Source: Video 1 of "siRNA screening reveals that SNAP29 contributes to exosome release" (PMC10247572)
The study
The authors use siRNA knockdown in the human prostate cancer cell line PC-3 to ask which proteins, mainly SNAREs (membrane fusion proteins), affect the release of small extracellular vesicles. One of them, SNAP29, is studied in more detail.

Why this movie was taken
It is the example movie for the live assay of multivesicular bodies (MVBs) fusing with the plasma membrane. It shows one PC-3 cell transiently transfected with CD63-pHluorin (green). CD63 is a membrane protein typical of MVBs; pHluorin is a pH-sensitive GFP, dim in acidic compartments and bright at neutral pH, as outside the cell. The caption does not say whether the cell got non-targeting or SNAP29 siRNA. Single panel, spinning disk confocal, 100x objective, focused at or near the plasma membrane. Images were taken at 1 per second and are played at 5 per second (5x normal speed); 181 frames, about 3 min. White circles are the authors' marks for events they scored. Scale bar 10 µm.

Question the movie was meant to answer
Can single MVB-plasma membrane fusion events be seen with this reporter, and if so where, when and for how long?

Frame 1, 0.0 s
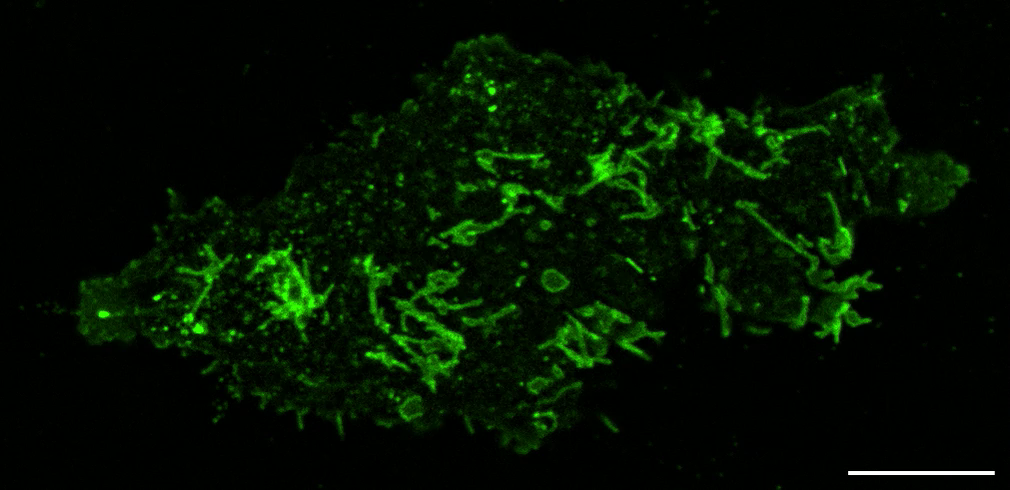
This PC-3 cell sorts the tetraspanin CD63 into multivesicular bodies, late endosomes whose limiting membrane buds inward to form intralumenal vesicles. Many MVBs deliver their cargo to lysosomes, but some travel to the cell surface, where SNARE proteins drive fusion and the vesicles are released as exosomes. The pHluorin sits on the lumenal side of CD63, so acid quenches it inside an MVB. When a fusion pore opens, protons escape and the tag meets neutral medium, so fusion should appear as a sudden local flash. Its fading would then reflect CD63 spreading in the plasma membrane, vesicles leaving, or re-acidification after the pore closes.

At the start, the cell is well spread, about 60 µm long, and already has CD63 in neutral surroundings. The reporter faintly outlines the surface and its thin edge protrusions. Brighter branched ridges are probably folds or ruffles of plasma membrane, where more membrane lies in the focal plane. Rings up to nearly 2 µm across could be membrane folds or large, weakly acidic vacuoles. The many puncta could be recent fusion sites, surface CD63 clusters, non-acidic endosomes or attached vesicles. Silent, acidic MVBs would be largely invisible, and one frame cannot identify a fusion: that needs an abrupt rise in brightness.

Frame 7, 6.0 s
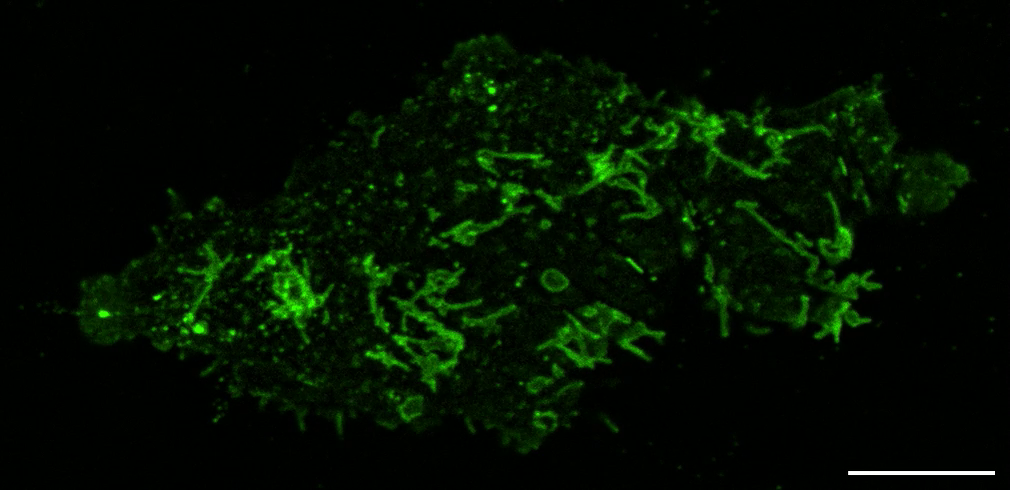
The cell shows no clear MVB fusion in these six seconds: no spot makes the abrupt jump in CD63-pHluorin signal expected when an acidic MVB opens, and the authors have marked nothing yet. The closest candidate is a soft patch, nearly 1 µm wide, beside the dark gap between the main cell body and the smaller lobe. It is faint at the start and brightens steadily through 6 s instead of in one step, so an endosome or bit of membrane moving into focus explains it better than a pore opening.

The brightest puncta hold their places and much of their signal, so they are probably stable pools of CD63 at neutral pH, such as surface clusters or attached vesicles, rather than fusions caught mid-flash. The branched ridges and large rings also persist with only small shape changes, which fits slowly remodelling membrane folds, though stability alone does not rule out internal compartments. This gives a steady background against which a real fusion should stand out.

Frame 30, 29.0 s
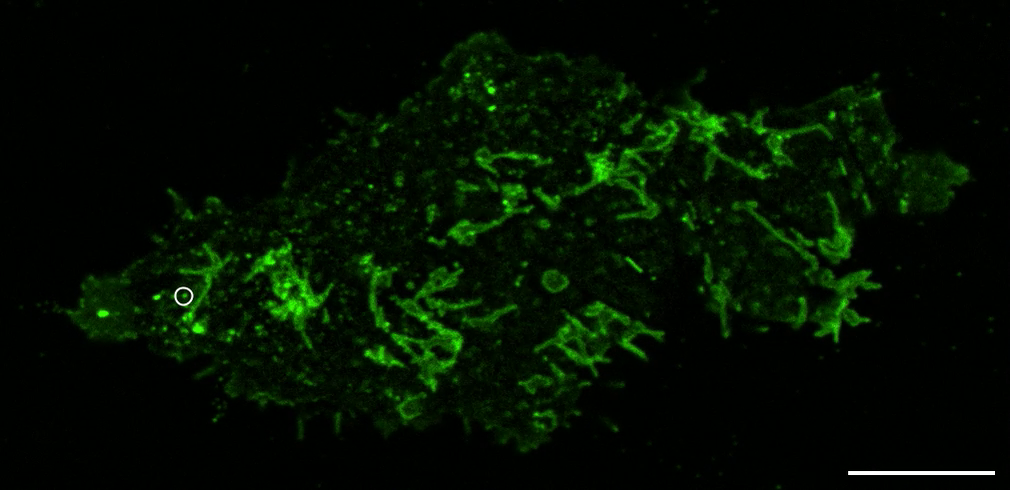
The cell shows its first convincing MVB fusion candidate near its narrow end, beside a branched ridge. The site carries only a faint speck of CD63-pHluorin until 9 s, then brightens six- to sevenfold within a single second at 10 s; the authors' circle appears 2 s earlier. The probable cause is a fusion pore opening and neutralising a docked, acidic MVB. A step this fast in a spot that stays fixed is hard to explain by an endosome drifting into focus.

The decline has two speeds. About a quarter of the signal goes in the first second, perhaps as CD63 from the MVB's outer membrane spreads into the plasma membrane. The rest dims slowly, and more than half the peak remains at 29 s. CD63 diffusing freely should leave such a small spot within seconds, so much of it is probably held there, on exosomes still attached or in a fusion site that has not flattened. In HeLa cells, CD63-pHluorin flashes also far outlast those of the membrane cargo VAMP2, by a mean of about 107 s to 2 s (PMC5839777). Re-acidification or bleaching could add to the fading. Released vesicles are not resolved.

The soft patch beside the dark gap peaks at about 10-12 s and is nearly gone by 20 s, unmarked. Its gradual rise and fall fit a compartment passing through focus, while the brightest puncta and ridges persist.

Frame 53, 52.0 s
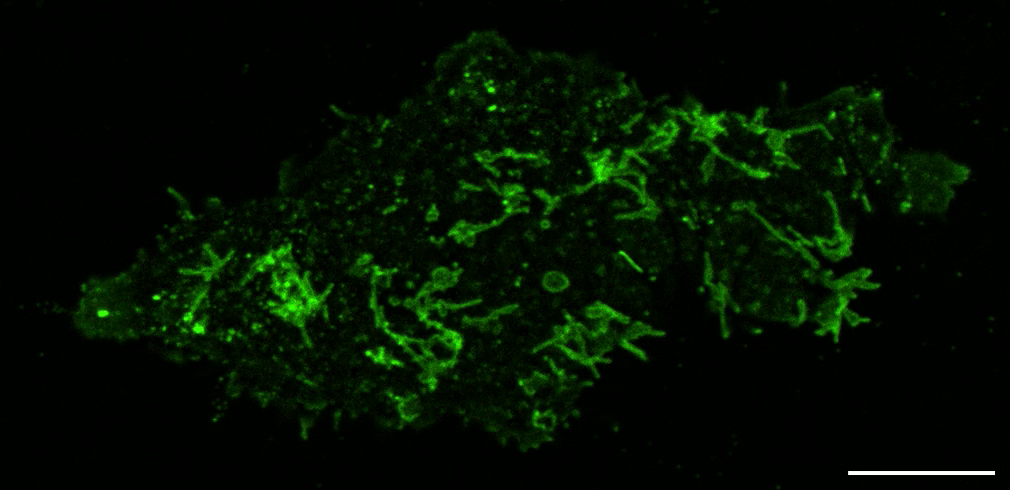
The cell probably fuses a second MVB with the plasma membrane, this time near the margin of the main body, away from the first site. A very faint CD63-pHluorin speck is already there, is circled at 32 s and doubles in brightness within one second at 34 s. It falls to roughly half in about 5 s, is close to background when the circle goes after 41 s and has vanished by about 48 s. The abrupt step supports a pore opening, but the flash is only about a third as bright as the first. A small MVB, few reporter molecules or incomplete neutralisation could explain the weakness, and an endosome drifting into focus is harder to exclude here.

The first site keeps its circle until 42 s, about 32 s after its flash, and a faint remnant lasts to nearly 50 s; the second was followed for only 7 s after its flash. The shorter signal would fit faster loss of CD63 from the site, by spreading or vesicle release, but a dimmer spot also sinks into background sooner. At both sites the circle appears 2 s before the jump, so the mark leads the event and the flash itself gives the time of fusion.

The branched ridges and large ring persist with slight reshaping, so both candidates are local events rather than a cell-wide change.

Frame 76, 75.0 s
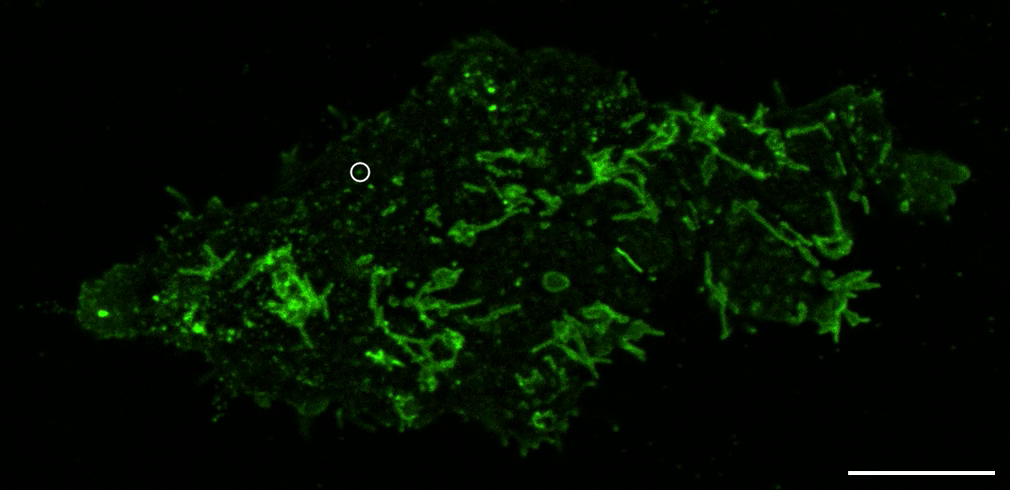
The cell goes about 40 s without another fusion flash, but a third MVB may be waiting a little over a micrometre inside the main body's upper margin, on the opposite side from the second site. A small CD63-pHluorin punctum has been brightening slowly in one place, already faintly visible at 52 s and roughly half as bright again by 75 s. The authors circle it from 74 s, yet it has made no abrupt jump, so no pore opening is evident so far. The slow, stationary gain fits a docked MVB whose lumen is not fully acidic, or one settling closer to the focal plane; an already neutral endosome held near the surface would look the same. At the two earlier sites the circle preceded the flash by 2 s, so the mark alone does not date a fusion.

Three marked sites in 75 s, each in a different place, suggest that detectable fusions are sparse and not confined to one hotspot, though dim events could be missed. The ridges and large ring persist with slight reshaping. The signal over the whole cell declines slowly and evenly; bleaching or a small focus shift could explain this broad loss, so it need not mean CD63 is leaving the surface.

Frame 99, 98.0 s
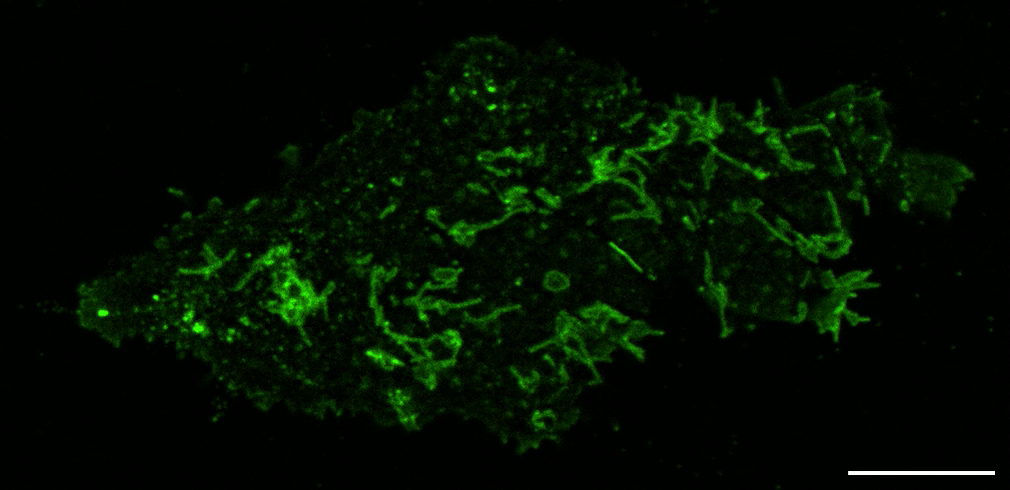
The third site now behaves like a true MVB fusion. The CD63-pHluorin punctum that had been waiting there jumps about 2.7-fold within a single second at 76 s, without moving. It loses about a fifth of its signal in the next second, holds near three quarters for several seconds, falls to half after about 13 s and is faint by 95 s; the circle is last seen at 92 s. An abrupt step in a stationary, already visible spot is what a docked, partly acidic MVB should give when a pore lets its remaining protons out, and it argues against an endosome travelling past. Fusion with a neutral endosome beside it could also neutralise an MVB and look similar.

The signal is followed for about 16 s after its flash, between the first two sites. Its quick initial drop and slow tail resemble the first event: some CD63 probably spreads away at once, while the rest leaves gradually, with re-acidification an alternative for the fading.

No further fusion is marked by 98 s. The cell's thin margins and fine protrusions rearrange slightly, while the branched ridges and large ring persist, so ongoing surface remodelling is not accompanied by a burst of detectable MVB fusion.

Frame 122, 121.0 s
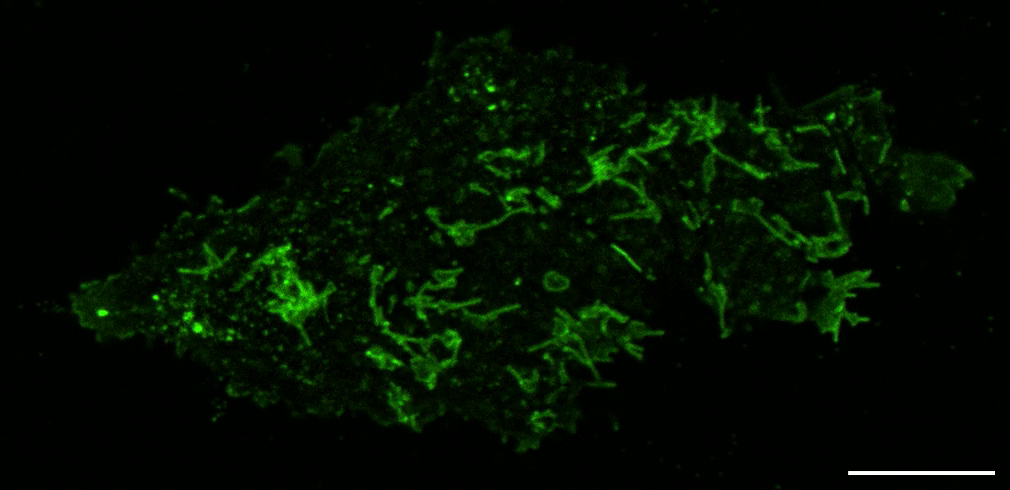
The cell goes through another quiet stretch for MVB fusion. No site is marked and no punctum makes a convincing, lasting fusion-like jump, so about 45 s have passed since the third site flashed; the last of that signal sinks into background by about 105 s. A bright spot beside the large ring holds its place and brightness, so it is probably a stable pool of CD63 at neutral pH. With only three scored events in two minutes, the silence could be chance spacing and need not mean fusion has been switched off.

The surface keeps moving meanwhile. The narrow end spreads outward by roughly half a micrometre, and the rounded margin of the upper lobe becomes ragged, with a thin protrusion by 121 s, probably driven by actin. Near the branched ridges, a small closed loop of CD63-pHluorin flattens into an elongated strip over about 10 s. This favours flexible membrane folds for at least some loops, although a collapsing vacuole is possible. The large ring persists.

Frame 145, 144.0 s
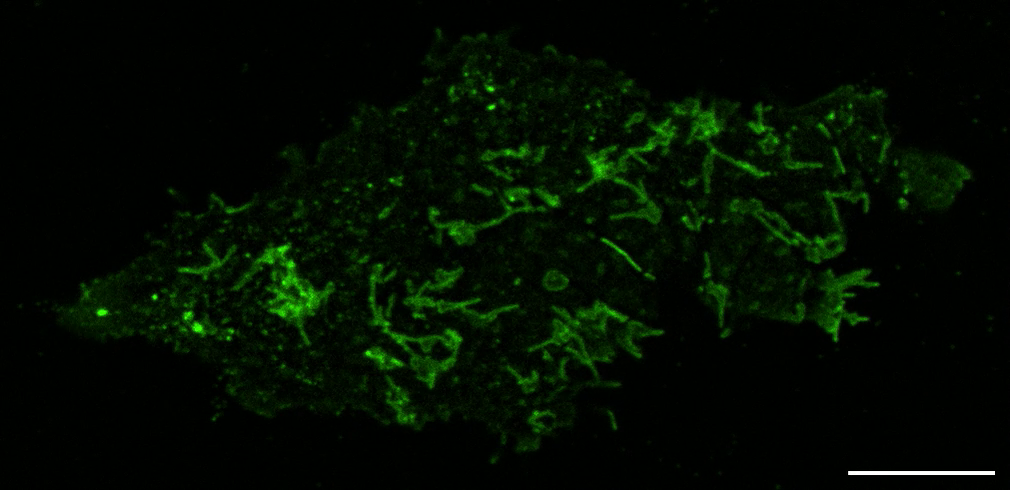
The cell may fuse another MVB that the authors did not mark. Beside the branched ridges, about 2 µm inside the main body's upper margin, a CD63-pHluorin punctum that has sat near that spot since about a minute into the movie jumps about 2.5-fold within one second at 137 s. It then loses nearly half of that signal in about 5 s and keeps the rest through 144 s. The step and two-speed decay closely resemble the third scored site, so a docked, partly acidic MVB opening is a good explanation. A second vesicle arriving on the same spot, or an acidic MVB fusing with a neutral endosome, would also fit, and the punctum was already clear beforehand. A dimmer spot near the narrow end appears at 121 s and goes after about 12 s; similar specks flicker beside it, so a moving vesicle is as likely there.

Surface remodelling continues. Near the dark gap, a straight CD63-bearing ridge lengthens from about 3.1 to 4 µm, all at one end, while a small spot beyond its other, fixed end becomes elongated. This gradual growth is unlike a fusion flash and fits an actin-supported fold or thin protrusion, though a neutral endosomal tubule extending along a microtubule is possible. The narrow end also pushes out by up to about 1 µm as a dim, soft-edged sheet, probably a small lamellipodium. The large ring keeps its size, though one side begins to form a corner.

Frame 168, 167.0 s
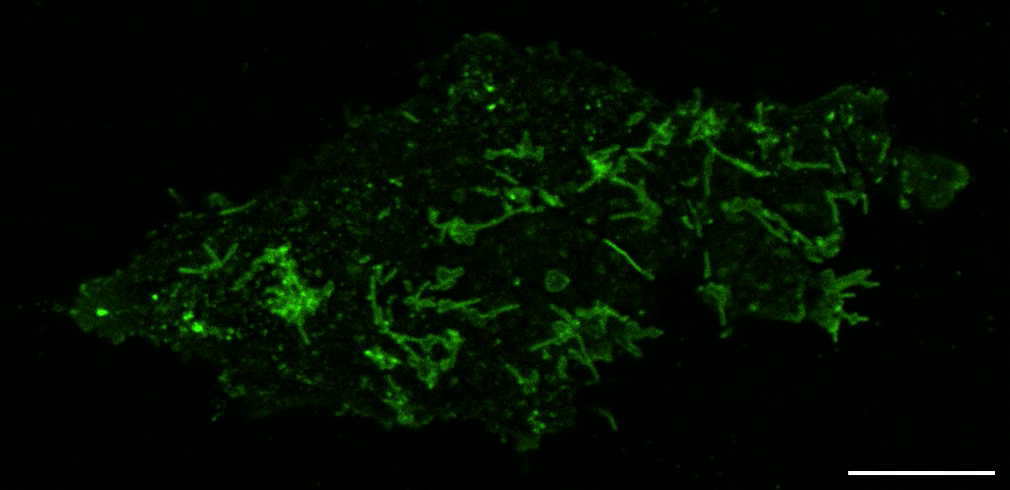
The cell again shows no scored MVB fusion and no new convincing CD63-pHluorin flash. The unmarked site near the upper margin of the main body stays fixed and still holds about half of its 137 s peak at 167 s, 30 s after the jump. Such retention fits exosomes held at a fusion site, but a persistent neutral endosome would also keep its signal. A short CD63-bearing strip also develops at that margin, farther toward the narrow end: a small piece is present by about 148 s and lengthens over the next 10-20 s. Its elongated shape and gradual growth fit a membrane fold or a neutral tubule better than an opening MVB.

Surface remodelling continues and partly reverses. The narrow end's dim sheet withdraws by roughly 1 µm, mostly between 147 and 152 s, leaving a sharper, more ragged edge. This supports a short-lived lamellipodium, probably pulled back as actin retrograde flow outpaced assembly or adhesions failed. The ridge near the dark gap stops advancing at about 4 µm and bends slightly, while its other end joins the neighbouring elongated spot by about 167 s. A small loop at the lower margin breaks into spots and short pieces. The large ring becomes more angular, so its membrane is flexible, but this does not settle whether it is a surface fold or a vacuole.

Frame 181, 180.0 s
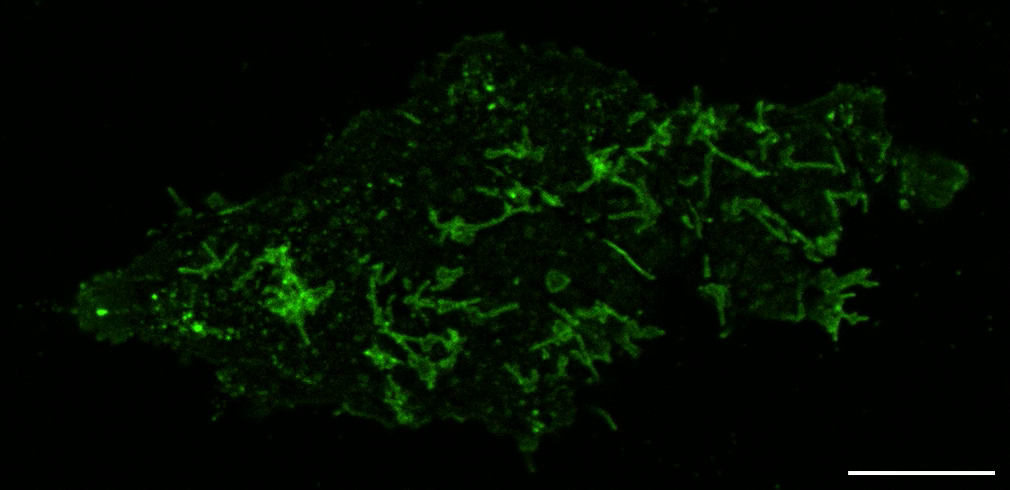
The cell ends the movie with no further scored MVB fusion and no new convincing CD63-pHluorin flash, about 104 s after the last scored one. The unmarked site that flashed at 137 s fades further in place, the spot beside the large ring dims slowly, and the ring stays angular, so its identity remains open. The narrow end does not send out a second sheet: its tip stays within a few tenths of a micrometre while its outline rounds off and broadens slightly. A thin process at the lower margin becomes clear by 175-180 s, so the edges remain active.

Over three minutes, this cell yielded three scored sites, flashing at 10, 34 and 76 s in separate places and followed for about 32, 7 and 16 s afterwards, plus one similar unscored jump at 137 s. Single fusion candidates can therefore be followed: each rises within one second and fades much more slowly. They are sparse, and bleaching or focus drift could hide weak events. One cell of unstated siRNA treatment cannot show what SNAP29 does.

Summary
PC-3 cells sort CD63 into acidic MVBs, where pHluorin is quenched. If SNAREs fuse an MVB with the plasma membrane, the lumen neutralises, CD63-pHluorin brightens and intralumenal vesicles can leave as exosomes. This cell began with reporter already in neutral surroundings: a faint surface outline, stable puncta, branched ridges and rings, probably mostly membrane folds.

Against that background, three sites were scored, each circled from 2 s before an abrupt jump. The first, near the narrow end, flashed at 10 s (circled 8-42 s); the second, near the lower main-body margin, at 34 s (32-41 s); the third, slightly inside the opposite margin, at 76 s (74-92 s). An unscored punctum near the upper margin made a similar jump at 137 s. Meanwhile the surface kept remodelling: the narrow end's thin sheet spread by about 1 µm until 144 s and withdrew by 152 s, probably through actin. The overall signal declined gradually by about 30%, perhaps through bleaching.

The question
Largely yes. Single candidate fusions can be seen as steps completed within one second: about sevenfold at the first site, twofold at the second and 2.7-fold at the third. They occur at separate places, flash within the first 76 s and were followed for about 32, 7 and 16 s. The first and third are convincing; the second is dim. A faint speck precedes each jump, most clearly at the third site, where it brightened slowly for over 30 s. The speed and fixed position argue against neutral endosomes drifting into focus, but not against an MVB fusing with a neutral compartment, and released vesicles are unresolved. The unscored jump shows that scoring is not clear-cut, and three scored events in one cell cannot establish a rate, preferred location or SNAP29 effect.

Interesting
First, CD63 lingered at the first site: a quarter of the flash went in one second, yet half remained after more than 20 s, and the third site also decayed at two speeds. Outer-membrane CD63 may spread quickly while attached exosomes or an unflattened site hold the rest; in HeLa cells CD63-pHluorin flashes average about 107 s (PMC5839777). I am moderately confident of retention, less of its cause. A brief acid wash would quench exposed reporter, while FRAP would test exchange with surrounding membrane.

Second, the punctum seen before the third flash, and before the jump at 137 s, may be a docked MVB with a partly acidic lumen. A pH-insensitive second tag on CD63 would show whether the vesicle was already there and how long it waited.

Third, a straight CD63-bearing strip near the dark gap grew from about 1.6 µm at 0 s to 3.3 µm at 98 s and 4 µm at 144 s, with a pause between about 96 and 120 s, then joined a neighbouring spot by 167 s. The growth is clear; whether it is a surface fold, protrusion or neutral tubule is not. A membrane-impermeant surface dye, with actin and microtubule labels, would distinguish these.

Fourth, CD63-positive specks lie outside the cell in a line beyond the narrow end, present from 0 to 180 s. They could be deposited vesicles or retraction-fibre remnants; migrating HT1080 cells leave exosome trails (PMC7190671). Confidence is low, since their deposition was not seen. Longer imaging with a membrane dye, followed by correlative electron microscopy, would test this.

